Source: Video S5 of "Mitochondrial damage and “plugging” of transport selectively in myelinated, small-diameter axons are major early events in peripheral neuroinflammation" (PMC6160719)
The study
The authors use confocal microscopy of the exposed saphenous nerve in living, anaesthetised mice to study mitochondria and their transport in axons of different diameters, in experimental autoimmune neuritis (a model of Guillain-Barré syndrome) and after focal laser damage to mitochondria.

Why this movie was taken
It belongs to the laser experiment, done in mice immunised for neuritis but without symptoms (Thy1-CFP-S line, CFP-positive or -negative littermates). A region was scanned repeatedly at 561 nm until its TMRM signal was bleached; filming followed immediately. Only TMRM (red) is shown: it accumulates in mitochondria that keep their membrane potential, and is not specific to axons. Single panel: left of the white line was not exposed to the damaging laser; right of it was. The printed arrow gives the anterograde direction (towards the peripheral terminal), left to right. 50 frames, about 2 s apart, 0 to 98 s on the printed clock. Scale bar 20 µm.

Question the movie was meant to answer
Just after the laser exposure, do TMRM-labelled mitochondria move in or near the exposed area, and if so in which direction?

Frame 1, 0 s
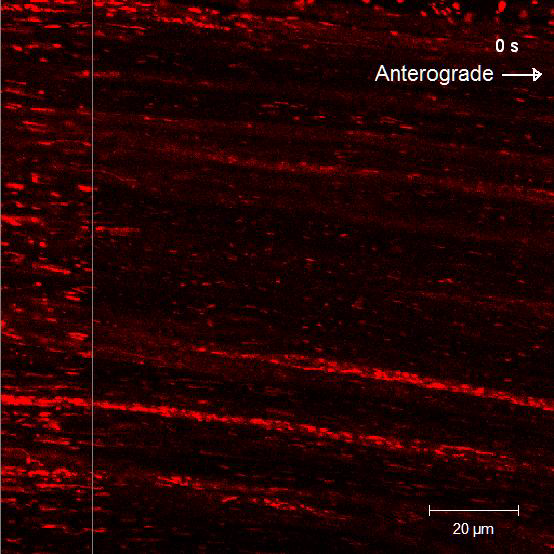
The saphenous nerve carries long sensory axons, some myelinated and some bundled unmyelinated, whose stretches far from the cell body depend on mitochondria for ATP to run ion pumps and transport. Microtubules in axons run with plus ends toward the terminal, so kinesins normally carry mitochondria anterogradely and dynein returns them, while most mitochondria stay docked. TMRM enters mitochondria in proportion to their membrane potential, so it reports polarised organelles, including those of Schwann and other cells.

The experiment asks whether polarised mitochondria still move in or near the stretch just exposed to 561 nm light, and which way. On the unexposed, proximal side, mitochondria hold TMRM strongly, as short rods aligned with the fibres. Beyond the line most fibres keep only faint specks, so their mitochondria have lost TMRM; bleaching of the dye and loss of potential would look alike here, though phototoxic depolarisation is likely.

The loss is uneven: a few slender, mitochondria-packed profiles remain bright, one continuing across the boundary. They may be bundles of thin axons or Schwann cell processes, possibly less damaged or lying at a depth that received less light; TMRM alone cannot decide. This single frame shows where charged mitochondria remain, but not yet whether any move.

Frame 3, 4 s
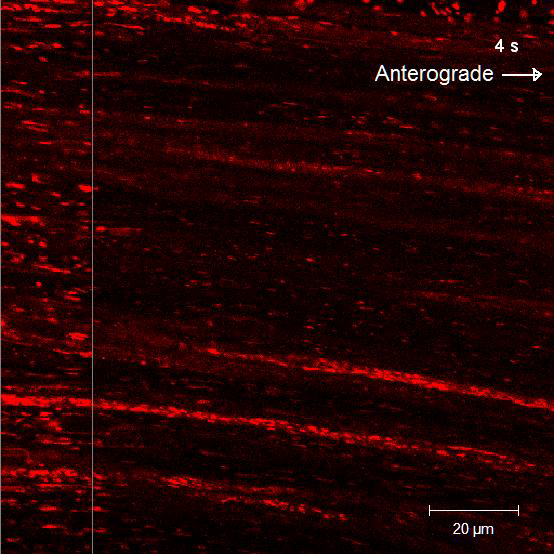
Charged mitochondria in the slender profiles may already be moving anterogradely inside the exposed stretch, while most others stay docked. The organelle at the proximal end of the upper bright profile lies about 1 µm farther from the cell body on each scan, 2 µm in 4 s. That is close to 0.5 µm/s, a plausible pace for kinesin: in resting saphenous axons of mice, moving mitochondria average about 0.3 µm/s and most are stationary (PMC3876979). Two even steps favour transport over a change of focus, but three scans are too few to be sure.

Rods just proximal to the boundary and the compact mitochondrion just inside it keep their places, so the nerve has not slid along its axis.

TMRM has neither returned to the damaged fibres nor visibly faded proximally, so there is no sign yet of repolarisation or of potential loss spreading along the axons.

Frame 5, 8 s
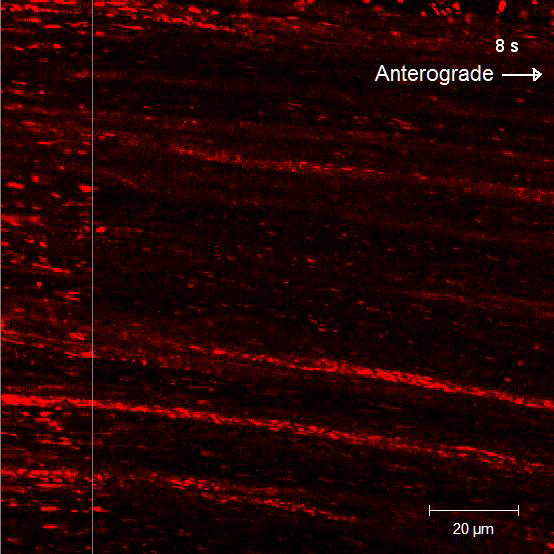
The mitochondrion leading the upper bright profile keeps moving anterogradely, another 1.4 µm by 8 s, so its even advance since 0 s (about 3.4 µm, 0.4 µm/s) now reads as motor transport. The TMRM signal that appears some 4–5 µm behind it is best read as a second mitochondrion coming up along the same narrow bundle. In the lowest profile a bright group also shifts distally by 1–2 µm. Kinesin is the likely motor in each case, since the motion is outward along the fibre.

These movers pass stationary neighbours. The rods just proximal to the boundary and the compact mitochondrion just inside the exposed stretch do not shift, as expected if only some organelles are coupled to active motors.

The faint, elongated structure distal to the compact mitochondrion dims over successive frames. It could be a damaged mitochondrion still losing charge, but drifting out of focus is equally possible. Most exposed fibres still lack strong TMRM signal.

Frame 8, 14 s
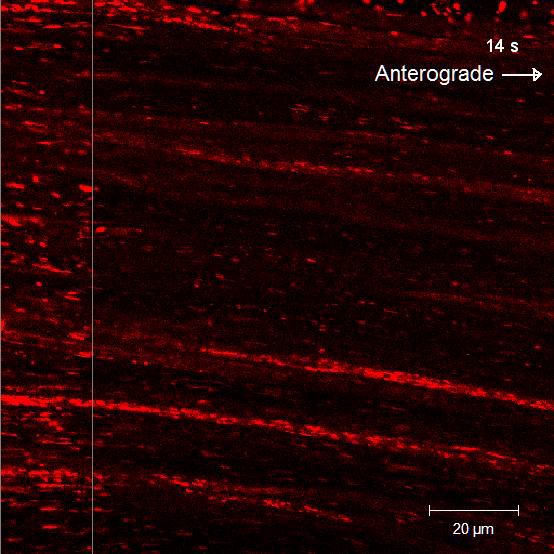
Mitochondria are travelling anterogradely in several axons inside the exposed stretch. In the upper bright profile the leading organelle gains about 3 µm in 6 s (0.5 µm/s), and the one behind it follows the same way. At the proximal end of the lowest profile, a mitochondrion that came into view at about 8 s gains 2 µm (0.35 µm/s). Such even progress past docked neighbours is what kinesin-driven transport looks like; a focus change would not carry separate organelles the same way at similar speeds.

Charged mitochondria also seem to be entering. In a fine, otherwise depleted fibre between the fainter profile and the compact mitochondrion, a small rod emerges at the line at about 10–12 s and lies nearly 2 µm beyond it by 14 s. In the lower thin strand, a short rod emerges just distal to the docked rod at the boundary at about 10 s.

The elongated structure beyond the compact mitochondrion is visible again, so its earlier dimming was probably focus or flicker rather than progressive depolarisation. Most exposed fibres still lack strong TMRM signal.

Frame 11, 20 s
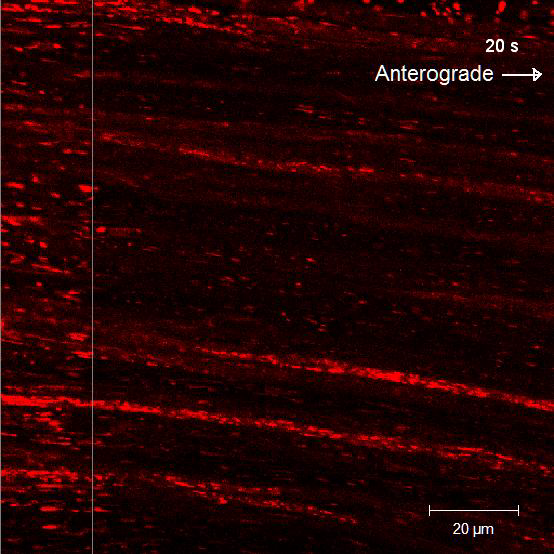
Anterograde transport continues in at least four axons or bundles, with organelles moving and pausing independently. In the upper bright profile the leading mitochondrion gains nearly 3 µm in 6 s, while the one behind it has stopped; that is why the trailing signal seems not to advance. A mitochondrion in the lowest profile gains about 1.5 µm, and one in the boundary-crossing profile, some 20 µm inside the exposed stretch, gains about 3 µm (0.5 µm/s). Independent runs and halts fit motors that engage and disengage on single organelles, and do not fit movement of the tissue.

Near the boundary, the small rod in the fine fibre moves to about 3 µm past the line and then slows. The fainter profile also gains a charged organelle that emerges at the line at about 14 s and lies 3 µm beyond it by 20 s. In the lower thin strand, TMRM just past the line belongs to the short rod that emerged earlier, so entry from the undamaged axon is likelier than repolarisation in place.

Most exposed fibres still show little TMRM, so this traffic reaches only some axons.

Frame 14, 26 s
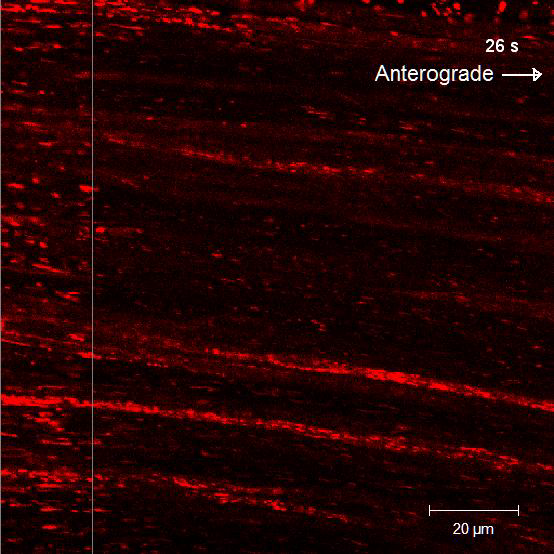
A charged mitochondrion now appears to leave the undamaged axon along the lower thin strand. At 26 s a new stub of TMRM signal extends about 2 µm past the line from beneath the docked rod there, while the rod itself does not move. The short rod that emerged earlier in this strand has meanwhile advanced 1–2 µm ahead of it. Successive organelles leaving past a docked one suggest that microtubules across the boundary still carry traffic.

Deeper in the exposed stretch, the tracked mitochondrion in the lowest profile gains 3 µm in 6 s (0.5 µm/s) and the one in the boundary-crossing profile nearly 3 µm. The gap between clusters in that profile fills as organelles pass through it, so the redistribution is anterograde. The small rod in the fine fibre pauses about 3 µm past the line, as transported mitochondria commonly do.

The compact mitochondrion stays docked, and most damaged fibres still show little TMRM, so this traffic is not broad repolarisation or resupply.

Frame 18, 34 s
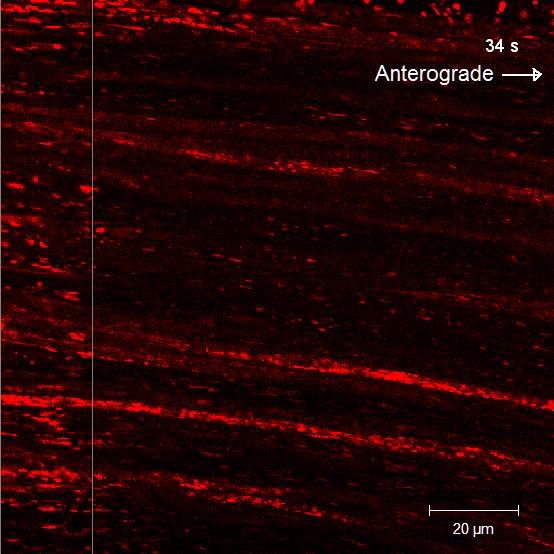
Kinesin-driven traffic is steady in the surviving slender profiles, and single mitochondria can be followed in each. In the lowest profile one organelle gains 3 µm in 8 s and another, some 50 µm beyond the boundary, gains 3.5 µm, both at about 0.4 µm/s. In the boundary-crossing profile, a mitochondrion about 30 µm inside gains 3 µm. The gap that opens between clusters there at 34 s marks one group moving ahead of the next.

Mitochondria near the boundary advance too. The stub that emerged in the lower strand has become a rod lying clear of the line and about 2 µm farther on, still leaving the docked rod behind. The small rod in the fine fibre resumes after its pause and gains 2 µm.

In the upper profile a proximal organelle gains less than 2 µm and slows, so the profiles do not move as one. A few TMRM-positive specks just inside the boundary near the lowest profile do not advance. Most exposed fibres remain depleted.

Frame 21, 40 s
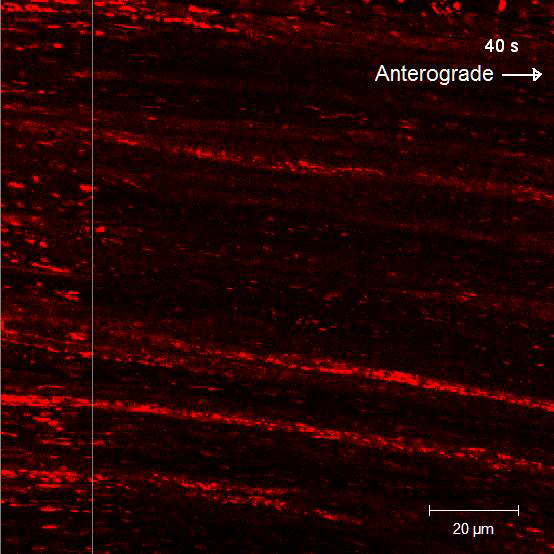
Mitochondria in the lowest surviving profile run anterogradely without reversing. The one near its proximal end gains nearly 4 µm in 6 s (about 0.6 µm/s) and another about 30 µm ahead gains 2.5 µm. The isolated small rod in the fine fibre gains a similar 2.7 µm; because that fibre is otherwise dark, this is a mitochondrion moving alone. The upper profile's proximal organelle and the compact mitochondrion hold their places, so tissue shift cannot explain it.

In the boundary-crossing profile the gap seen at 34 s largely fills as organelles in the nearer cluster advance, one of them by about 2 µm.

In another fine fibre, on the far side of the fainter profile, a faint mitochondrion that had been nearing the line appears to pass it between 34 and 40 s. It is dim, so this crossing is probable rather than certain. The specks just inside the boundary near the lowest profile persist without moving and are probably docked. Most exposed fibres remain depleted.

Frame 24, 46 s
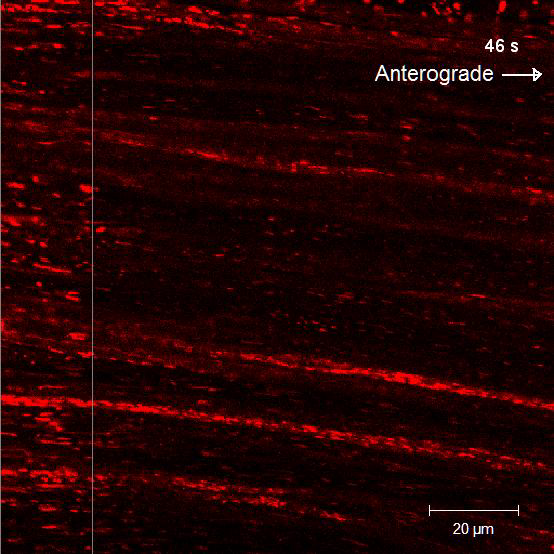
Anterograde movement in the lowest profile continues: its tracked mitochondrion gains about 2 µm in 6 s, and the more distal one also gains 2 µm. The TMRM signal that appears behind them, toward the cell body, is better read as another mitochondrion arriving about 11 µm past the line than as a return of the first, which has not turned back. In the upper bright profile a gap opens as some organelles move on from others that stay parked.

A charged mitochondrion also appears just past the line at 44 s, in a dark area between the compact mitochondrion and the upper strand, and lies roughly 2 µm inside by 46 s. No charged organelle was seen there a few scans before, so entry from the proximal axon is likely, although rising into focus would look similar. The small rod in the fine fibre, already deeper, gains another 3 µm (0.5 µm/s).

In the boundary-crossing profile a tracked mitochondrion gains 2 µm, and the signal filling in past the line fits organelles following it. Rods beside the line stay docked, and most exposed fibres remain depleted.

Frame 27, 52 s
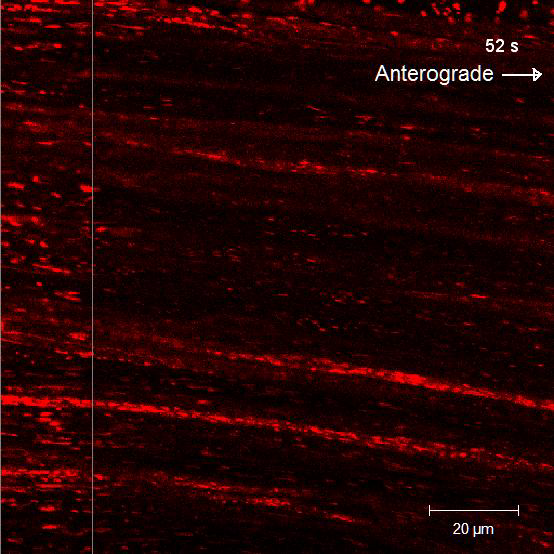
Mitochondria keep moving anterogradely in separate axons, each at its own pace. The small rod in the fine fibre is fastest, gaining 3.3 µm in 6 s (0.55 µm/s) and now lying about 15 µm inside the exposed stretch. In the lowest profile the distal mitochondrion gains about 1 µm and slows among docked neighbours, while the newcomer behind the main group moves up by 1–2 µm. In the boundary-crossing profile a tracked organelle gains nearly 2 µm. The lone mitochondrion just past the line barely moves, so it is pausing near where it first appeared.

The upper bright profile gives the only hint of movement toward the cell body: TMRM signal steps back by about 2 µm. Dynein could do this, but organelles overlap here and the gap behind also refills with arrivals from the proximal side, so no single retrograde mitochondrion can be followed.

Rods beside the line and the compact mitochondrion stay put, and most exposed fibres remain depleted of TMRM, with no sign of broad repolarisation.

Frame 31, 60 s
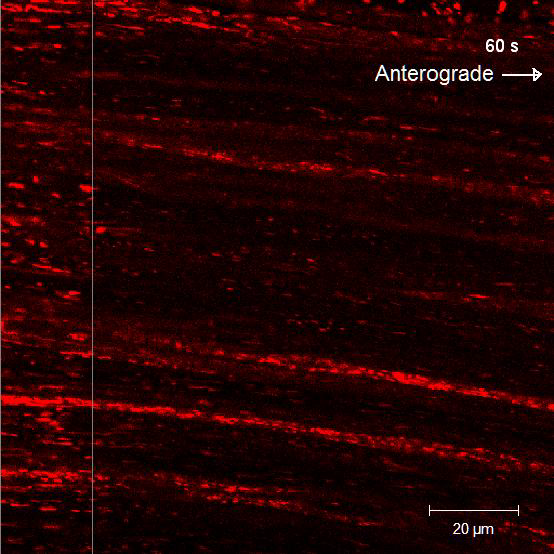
A charged mitochondrion in the lowest profile resumes its run after slowing, gaining about 5 µm in 8 s (0.6 µm/s) and passing a docked neighbour. It has been progressing distally since about 26 s, so its slowing and renewed run are the stop-and-go typical of kinesin cargo. Its signal stretches and dims as it goes, which makes its exact ends uncertain but not its direction.

On the unexposed side of the same profile, another mitochondrion leaves its resting place among docked rods and gains about 3 µm toward the line, reaching within 2–3 µm of it. Past the line, the lone mitochondrion in the dark area resumes and lies about 6 µm inside, and the small rod in the fine fibre gains 2 µm. A mitochondrion in the fainter profile gains nearly 3 µm, so its distal shift is transport.

In the lower strand, a short rod just past the line, beside the unmoved docked rod, is probably another organelle leaving the proximal axon. Most exposed fibres remain depleted.

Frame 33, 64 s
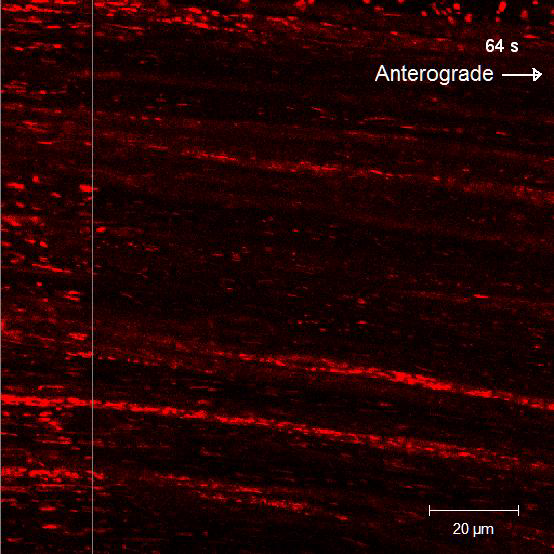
Mitochondria approach the boundary from the unexposed side in several axons. In the lowest profile, the organelle that left its resting place comes to within about 1 µm of the line at 64 s, at 0.4 µm/s. A second one moves up along the lower edge of the boundary-crossing profile, 5 µm short of the line. A third comes into view about 9 µm short, in a fine fibre on the far side of the fainter profile. Anterograde transport is therefore working both upstream of the damage and within it.

Inside the exposed stretch, the lone mitochondrion and the small rod in the fine fibre each gain about 2 µm in 4 s. In the lowest profile one mitochondrion behind the leading one gains 1.6 µm; the leading one fades, but a weak signal continues about 1.6 µm farther on, so it has dimmed or left focus rather than stopped. In the boundary-crossing profile the gap narrows as the nearer cluster moves up behind slower neighbours.

Most exposed fibres remain depleted, without broad repolarisation or resupply.

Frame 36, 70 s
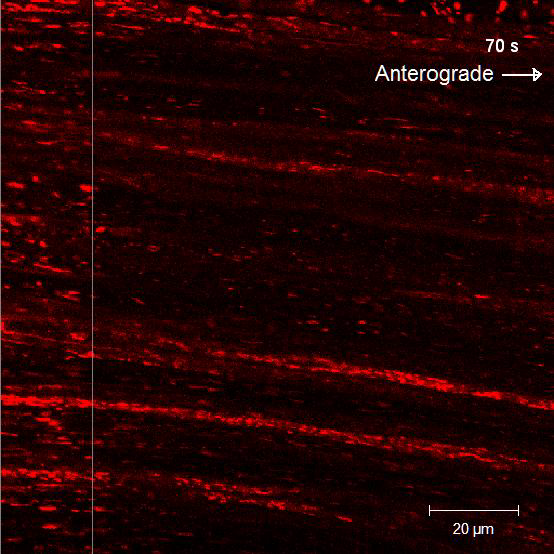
A charged mitochondrion crosses from the unexposed to the exposed axon. In the lowest profile, the organelle that had been approaching passes the line at about 65 s and lies 1–2 µm beyond it by 70 s, at roughly 0.4 µm/s, while rods beside it stay docked. Because it can be seen on both sides, this is entry and not repolarisation in place. In the boundary-crossing profile a cluster likewise moves up to the line, and in the fine fibre beyond the fainter profile a mitochondrion runs about 6 µm toward it at nearly 1 µm/s.

The lone mitochondrion in the dark area, present since 44 s, gains about 2 µm (0.3–0.4 µm/s) and is now bright and oblique. In the lowest profile two organelles deeper inside gain roughly 2 and 4 µm, so the clearing of trailing signal there is mainly departure. The small rod in the other fine fibre gains 1–2 µm.

The upper strand brightens on both sides of the line together, so that change may be focal. Most exposed fibres remain depleted.

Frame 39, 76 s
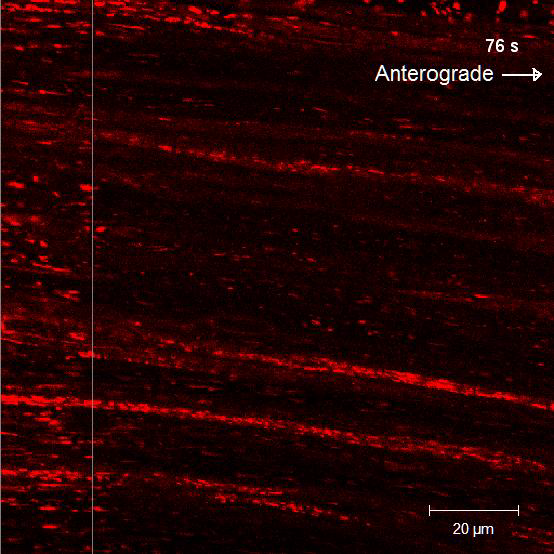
The lone mitochondrion continues anterogradely through the damaged stretch. It gains another 1.5–2 µm (about 0.3 µm/s), and at 76 s it is dimmer and drawn out but still present, about 11–12 µm beyond the line, so it has kept at least some charge. The weaker signal may mean a slight change of depth or some loss of potential.

More mitochondria reach the boundary from the unexposed side. The cluster in the boundary-crossing profile now straddles the line, and an organelle on that profile's lower edge arrives there at 76 s. The rod in the fine fibre beyond the fainter profile is within 1 µm of it, slower than before. The mitochondrion that crossed in the lowest profile moves on by 1 µm.

The small rod in the other fine fibre has slowed almost to a halt about 21 µm inside, so a run can end well within the exposed area. A mitochondrion in the fainter profile creeps about 1 µm distally, and one in the lowest profile gains 2 µm. The compact mitochondrion and most rods beside the line stay docked, and most exposed fibres remain depleted.

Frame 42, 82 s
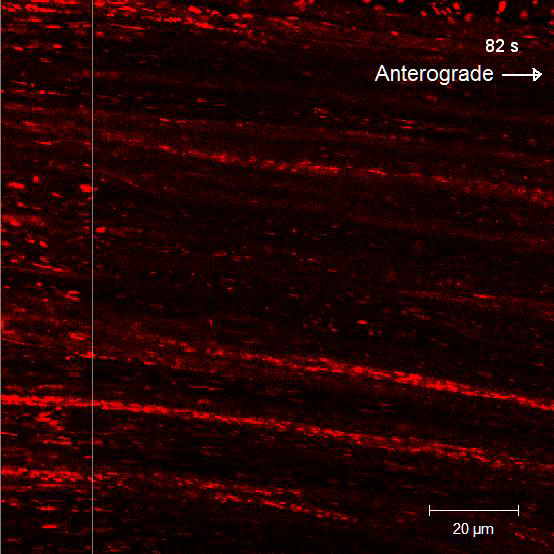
Charged mitochondria enter the exposed stretch in at least two more places. In the fine fibre beyond the fainter profile, a rod visible on the proximal side straddles the line at about 78 s and lies 2–3 µm past it by 82 s (nearly 0.6 µm/s). In the boundary-crossing profile, the cluster that straddled the line at 76 s lies mainly beyond it by 82 s, with organelles along its lower edge gaining about 3 µm. Since both were seen before they crossed, this is anterograde entry from the undamaged axon, probably by kinesin.

The mitochondrion that crossed earlier in the lowest profile advances another 1.5 µm. The lone mitochondrion in the dark area does not vanish but gains about 3 µm, reaching some 14–15 µm inside. Behind it a second faint rod becomes visible, about 6 µm past the line.

Despite this traffic most exposed fibres remain depleted: the organelles arrive singly or in small groups, while most rods beside the line stay docked.

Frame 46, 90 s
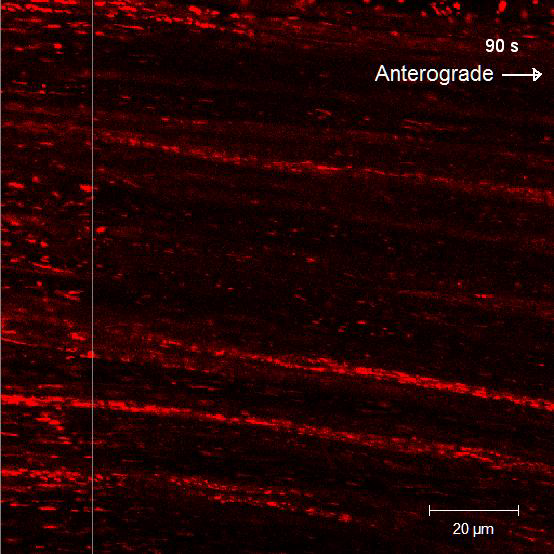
Mitochondria that have just entered the exposed stretch keep travelling away from the cell body. The rod in the fine fibre beyond the fainter profile gains nearly 6 µm in 8 s (0.7 µm/s), now about 8 µm past the line. In the boundary-crossing profile the cluster just inside advances by 3–5 µm, a gap opens behind it, and more charged organelles straddle the line, so a following group is arriving from the proximal axon. The mitochondrion that entered in the lowest profile gains 1.5 µm.

The lone mitochondrion reaches about 17 µm inside at 88 s and then becomes too faint to follow, whether by leaving focus or by losing potential. The second rod behind it gains over 5 µm (about 0.65 µm/s), so this dark area receives a succession of movers.

The fainter profile brightens along much of its length at once by 88–90 s, which is too broad for transport and is probably a depth change, although organelles within it still creep distally. Most exposed fibres remain depleted.

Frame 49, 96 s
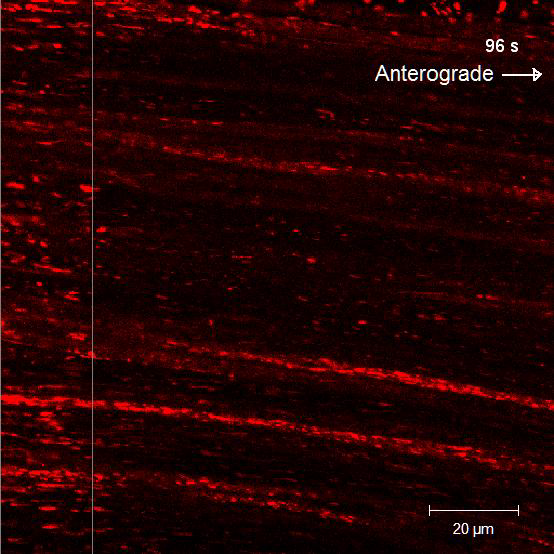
Anterograde transport continues inside the exposed stretch with no sign of reversal. The second lone rod, in the depleted area above the upper bright profile, gains about 4 µm in 6 s (0.6 µm/s) and brightens, reaching nearly 16 µm past the line. It has advanced on every scan since 82 s, so this is a sustained run. The rod that entered in the fine fibre beyond the fainter profile gains about 3 µm. In the upper bright profile, a mitochondrion that had crept distally since 90 s or before gains nearly 2 µm.

In the boundary-crossing profile the cluster's trailing edge lies a few micrometres farther distal, and a gap separates it from charged mitochondria now straddling the line. Its leading edge barely advances, so organelles may be gathering behind docked ones, but the supply from the proximal side persists.

The fainter profile loses much of the proximal signal gained by 90 s, which supports a depth change there. Most rods beside the line and the compact mitochondrion stay docked, and most exposed fibres remain depleted.

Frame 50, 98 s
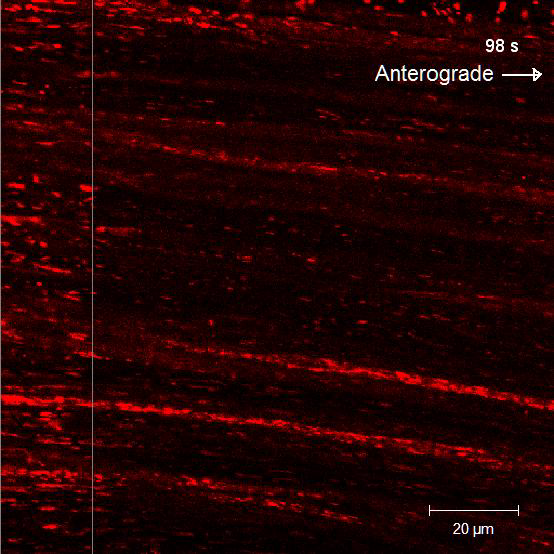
Transport is still running in the last 2 s step, although most mitochondria stay docked. The second lone rod gains about 1.4 µm and the rod that entered in the fine fibre beyond the fainter profile about 1.5 µm, both near 0.7 µm/s. In the boundary-crossing profile the entered cluster moves by at most 1 µm.

The elongated structure beyond the compact mitochondrion reappears along roughly 7 µm at once. Filling it by transport would require more than 3 µm/s, so a focus change is likelier, and its earlier fading need not have meant lost potential.

Across the movie, charged mitochondria move almost exclusively anterogradely, mostly at 0.2–0.7 µm/s between pauses, in every surviving slender profile and in several otherwise dark fibres. Some are seen on both sides of the line and so enter the exposed stretch from undamaged axon. No retrograde mover could be followed reliably. Most exposed fibres remain depleted at 98 s, so traffic that adds a few organelles per minute has not yet replaced their docked mitochondria, and those have not visibly recovered TMRM.

